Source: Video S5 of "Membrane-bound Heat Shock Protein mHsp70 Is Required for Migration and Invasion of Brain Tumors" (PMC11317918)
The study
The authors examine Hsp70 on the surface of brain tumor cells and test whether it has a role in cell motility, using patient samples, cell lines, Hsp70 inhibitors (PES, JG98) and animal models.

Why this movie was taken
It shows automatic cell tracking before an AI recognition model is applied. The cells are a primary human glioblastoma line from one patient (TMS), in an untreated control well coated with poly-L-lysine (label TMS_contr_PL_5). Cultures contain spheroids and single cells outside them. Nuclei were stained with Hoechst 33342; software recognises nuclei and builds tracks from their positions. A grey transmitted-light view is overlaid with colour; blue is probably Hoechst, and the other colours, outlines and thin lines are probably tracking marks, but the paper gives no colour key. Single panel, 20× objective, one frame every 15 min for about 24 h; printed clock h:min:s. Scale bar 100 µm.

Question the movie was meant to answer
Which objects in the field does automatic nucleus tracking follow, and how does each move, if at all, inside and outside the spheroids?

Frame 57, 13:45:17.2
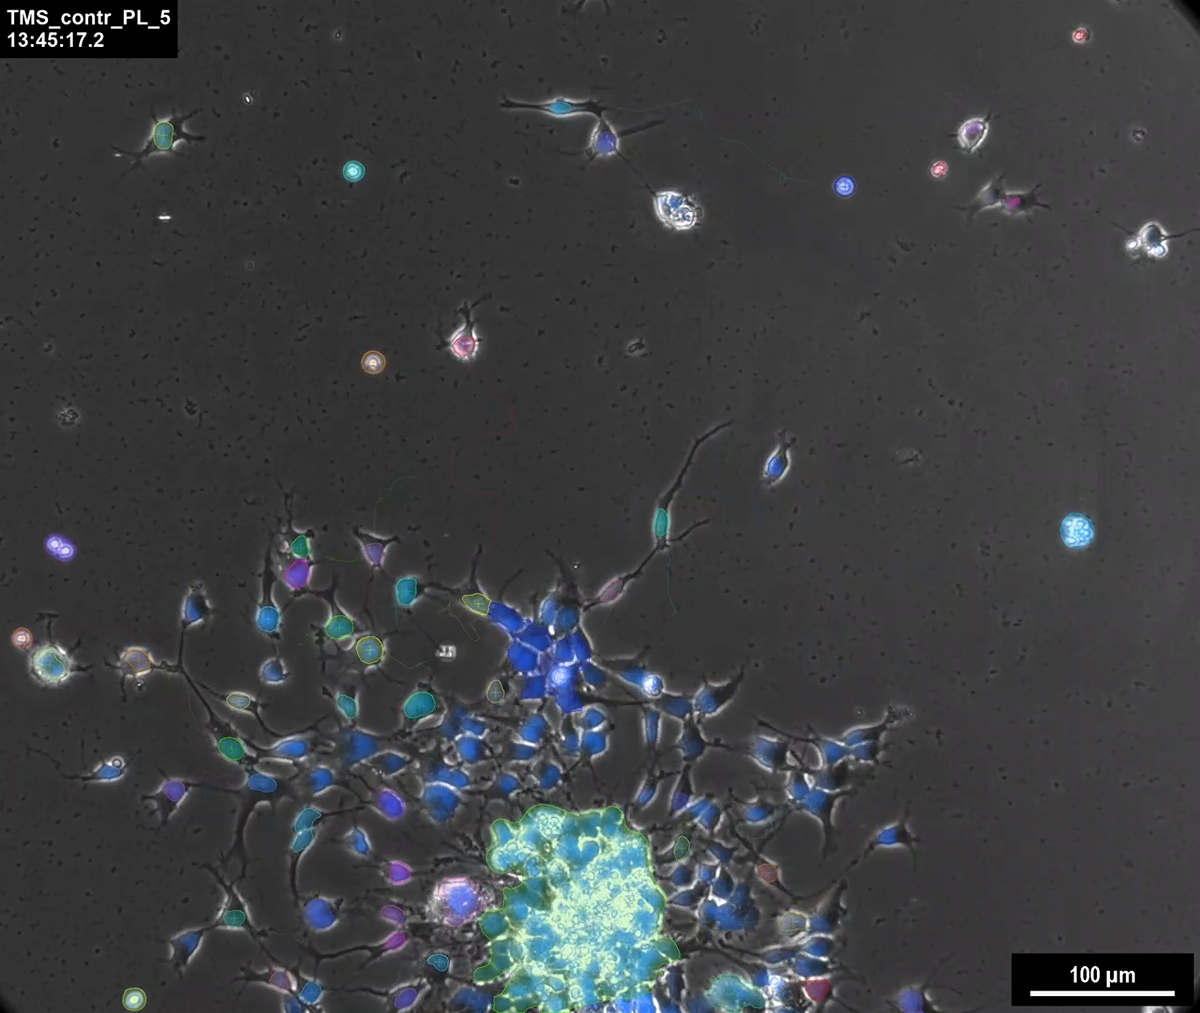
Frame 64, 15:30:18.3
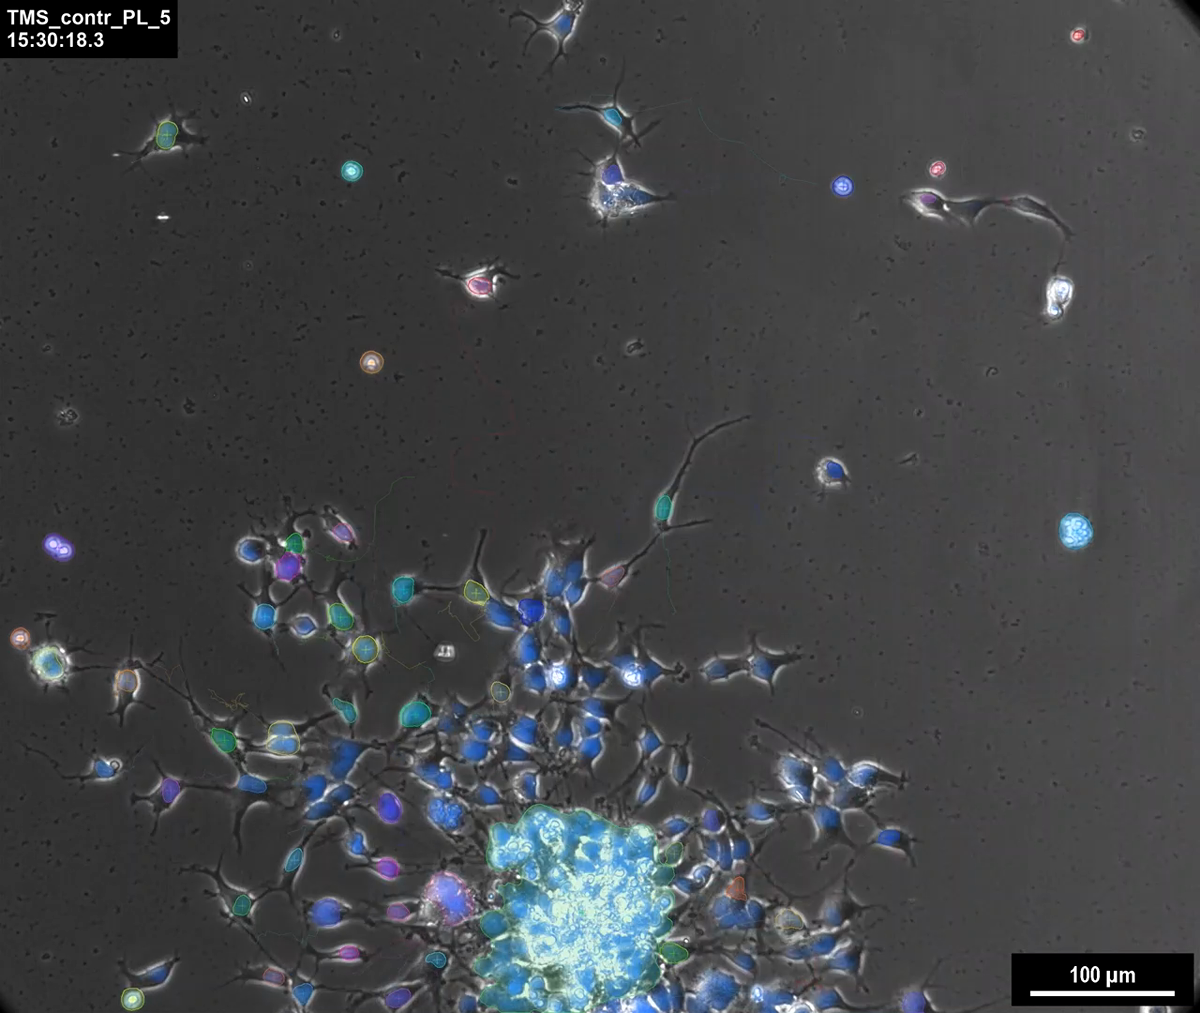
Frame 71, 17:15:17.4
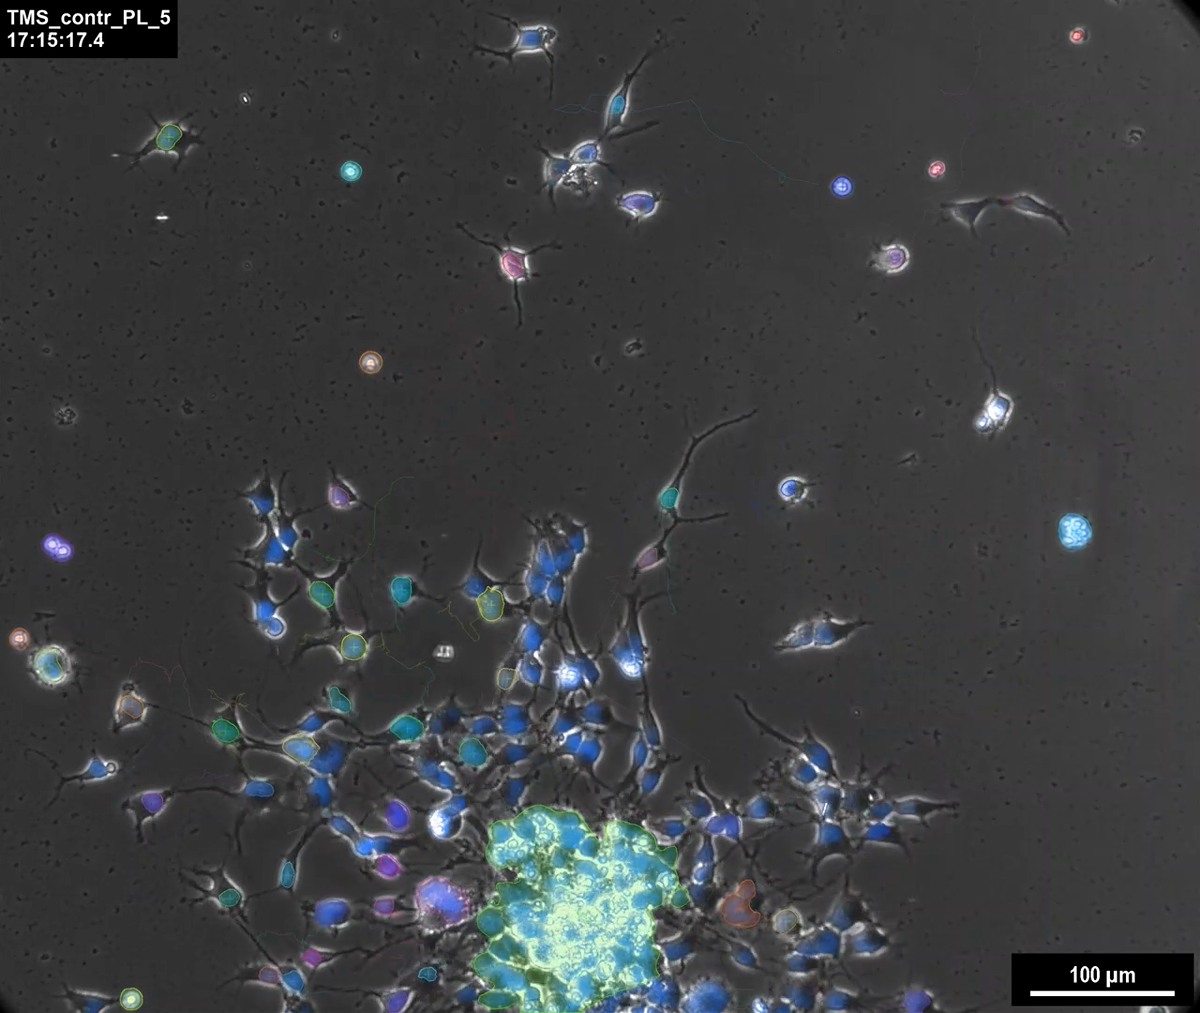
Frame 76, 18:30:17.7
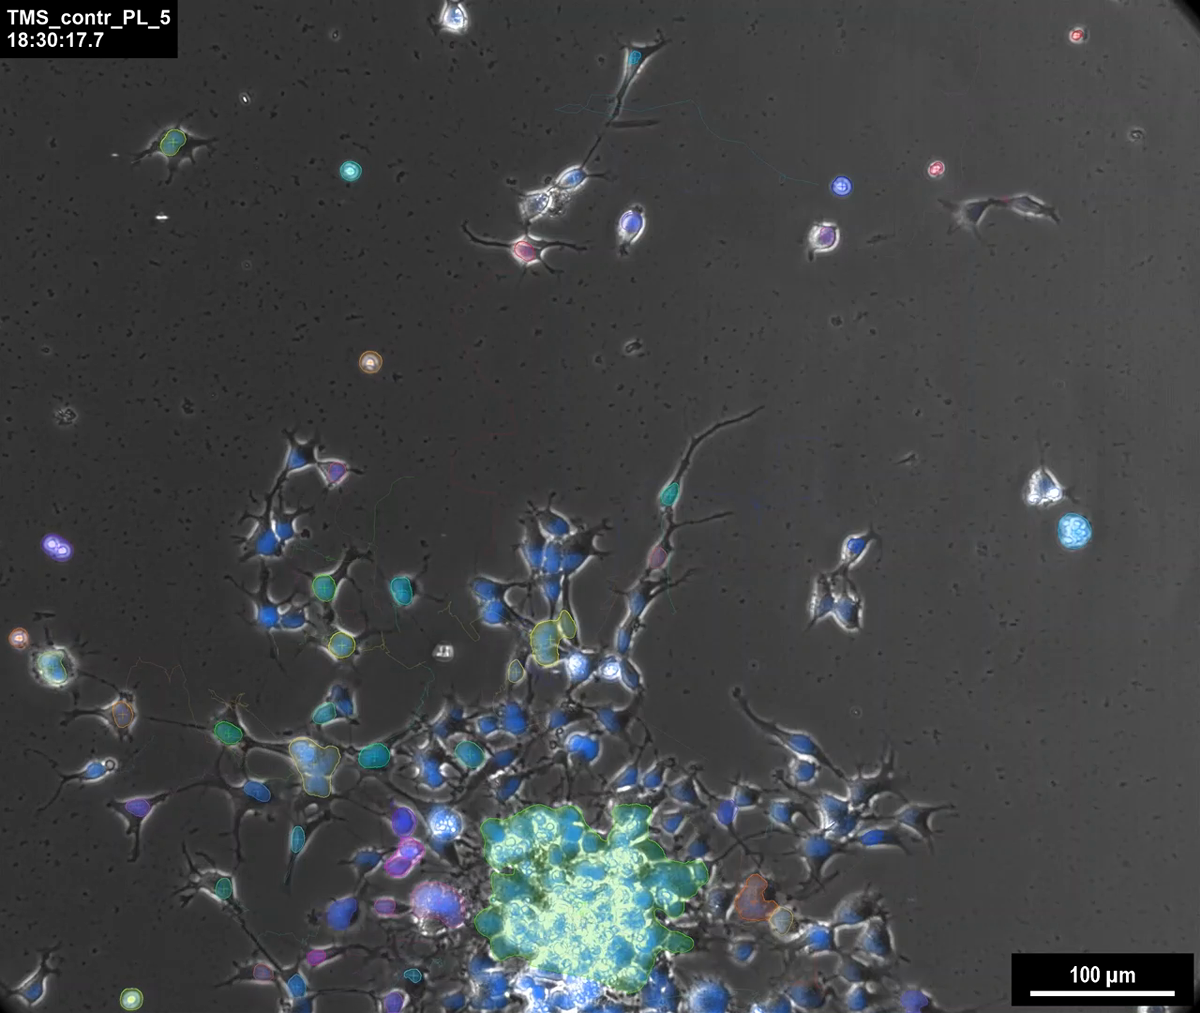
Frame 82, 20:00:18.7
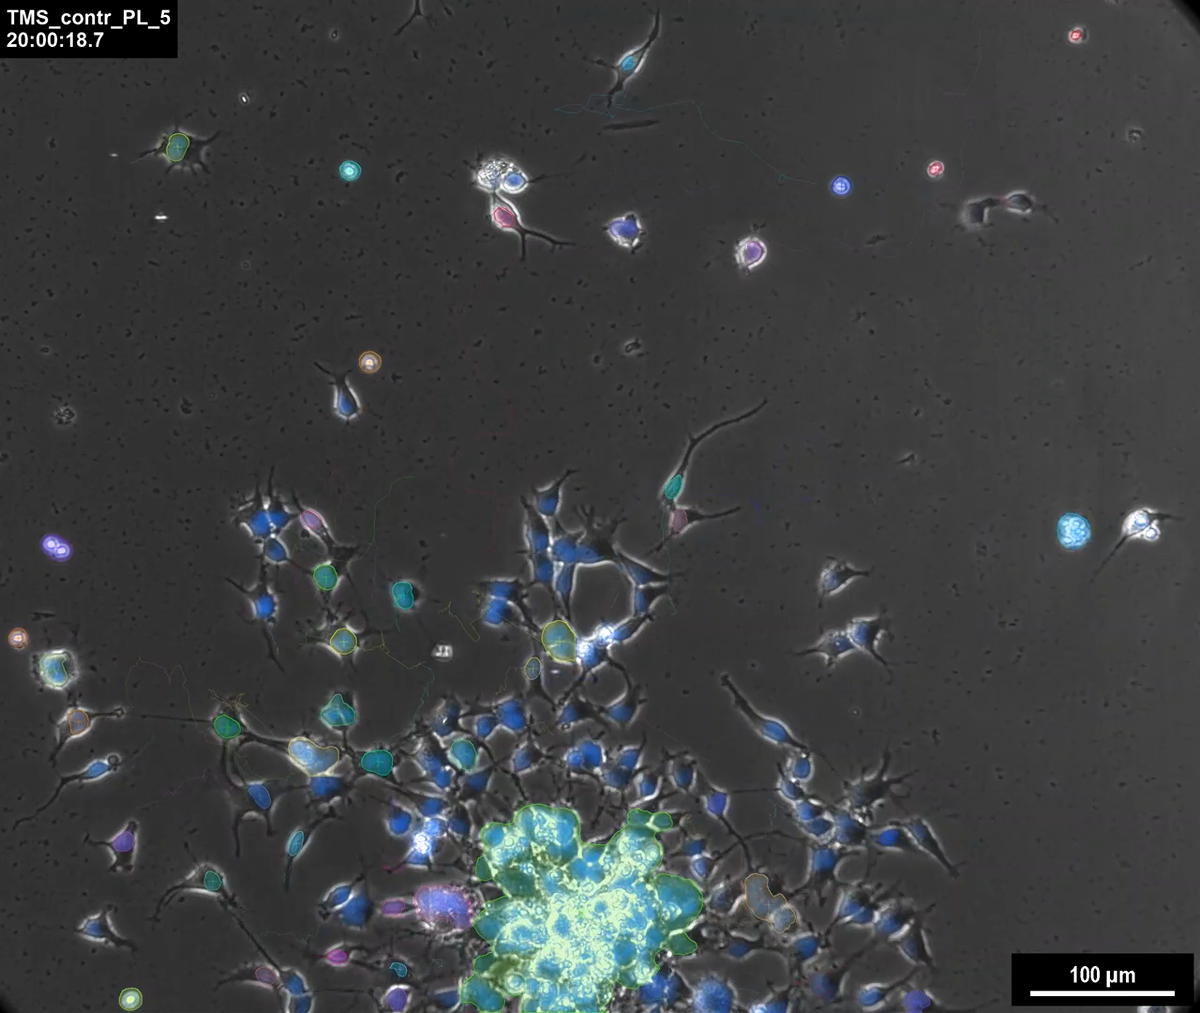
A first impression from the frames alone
Daughters stay bridged for hours, then appear to draw back into one body: possible late cytokinesis failure. The daughters elongated in opposite directions but stayed joined by a thin bridge for several hours. By 15:30 the tracking mark had settled on the bridge itself. From about 19:00 to 21:00 the two ends look progressively closer, and from 21:00 only one compact body is evident at that site. In other cells, a long mitosis followed by an unresolved bridge, sometimes containing DNA, can end in regression to a binucleate cell. Overlap of two daughters or the departure of one could look the same, and DNA in the bridge is only a guess. The late convergence was read from contact sheets.

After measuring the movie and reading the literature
Divided tumor cell's daughters draw back together
In one isolated, untreated brain tumor cell, two daughters stayed joined by a thin bridge for more than seven hours and then drew back into what looks like one body, though no membrane marker shows whether they truly fused, and the coloured spot on the bridge was the tracking software's leftover trail rather than DNA.

Two tests would settle this and neither can be had here. There is no membrane or midbody marker, so shared cytoplasm cannot be tested, and the overlaid colour does not give a secure nucleus count. The claim rests on 1 of 1 division followed in this movie.

What is seen is clear. A lone glioblastoma cell stays round for about five hours and cleaves at 13:00. The daughters spread apart but remain joined by a thin bridge in all 31 frames to 20:30. The pair then shortens. Its neck fluctuates at 3-14 px until 20:00, widens to 15, 18 and 26 px, and is gone at 20:45. At 21:00 there is one round body with a full halo. Neither daughter leaves.

What follows weakens the simple reading. The body flattens and becomes grey on one side and dark on the other. It shows one blue peak at 21:00 and two weak ones only in the last five frames. Failed abscission with late regression remains the best explanation, at about 55%, but two sisters pressed together without fusing is a serious rival at about 33%: in the PES movie touching cells can compact into one bright body.

The mark that 'settled on the bridge' is not DNA. It stays fixed while the cells move and sits where the tracked nucleus had been (correlation 0.886, falling below 0.35 with an 8 px shift; mirrored paths match almost as well, so only position is established). Other cells leave similar trails.

Controls come from the untreated S4 movie of the same line. Three clean divisions were found; the daughters parted promptly in 3 of 3, though all were lost in the crowd before late merging could be judged. Two of those mothers were round for about one hour and one for at least 2.5, so five hours is long by this small sample. S6 has one ambiguous event.

Cause is untested. Hoechst with repeated 405 nm light can disturb mitosis, but S4 cells under the same protocol divided.

The paper does not report division outcomes in the text, Figure 6 or the S11 legend. The nearest opened work shows bridge regression 4.6-12 h after anaphase in human mammary cells. What is left as new is a single case in an untreated patient-derived glioblastoma cell: ordinary in kind, and a warning against reading tracking marks as nuclei.

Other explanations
1. Sisters pulled together and apposed or overlapping without fusion: about 33%. For: two-toned body and two late blue foci; in S6 two touching cells compact into one bright body. Against: neck widening and the single halo at frame 86.
2. Dying cell collapsing, with or without fusion: about 10%. For: dark, dull late lobe. Against: it re-spreads and still changes between frames (3.73 against 1.12 background).
3. One daughter left: under 2%; none seen leaving in frames 84-90.
4. DNA on the bridge shown by the mark: rejected as evidence; the mark is a fixed trail. Fine chromatin threads are not excluded.
5. Third cell: it touches the left daughter at frames 60-68 and leaves about four hours before the collapse; a contribution cannot be tested.
6. Splicing: no sign; debris is continuous.

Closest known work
Nearest opened: PMC3343085 (passages). Human mammary cells with chromatin bridges; binucleation 4.6-12 h after anaphase onset by furrow regression. Same: bridge persisting for hours, then late merging. Differs: H2B-GFP shows the chromatin there; here there is no marker. What is left as new is only the setting: one untreated patient-derived glioblastoma cell.
Opened in passages, on cause only: PMC10620154 (light prolongs mitosis) and PMC11468280 (Hoechst effects).
Abstracts only: PMC4416800 (Reed-Sternberg cells by abscission failure), PMC12217976, PMC4891019, PMC6721694.
No hit described this in untreated patient-derived glioblastoma cells; openly licensed titles and abstracts only.

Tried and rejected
- Red spot as DNA: rejected. My earlier claim that it also reproduces the side branch of the path is withdrawn: mirrored paths correlate almost as well (0.78-0.84 against 0.886).
- Stage drift as a test of the spot: ambiguous. The spot moves to x 1001-1002 at frames 82-83 and back to 1006 at 84 while drift is -2 to -3 px.
- Two nuclei: not shown.
- First report said no clean division existed as a control; wrong, S4 has three.
- First report said S6 showed nothing similar; one ambiguous event now reported.
- Ring detector in S5 and S6 finds the focal cell, but the other candidates opened did not divide. Detector run of a check gave no output.
- Phase-correlation drift failed in frames with moving cells.

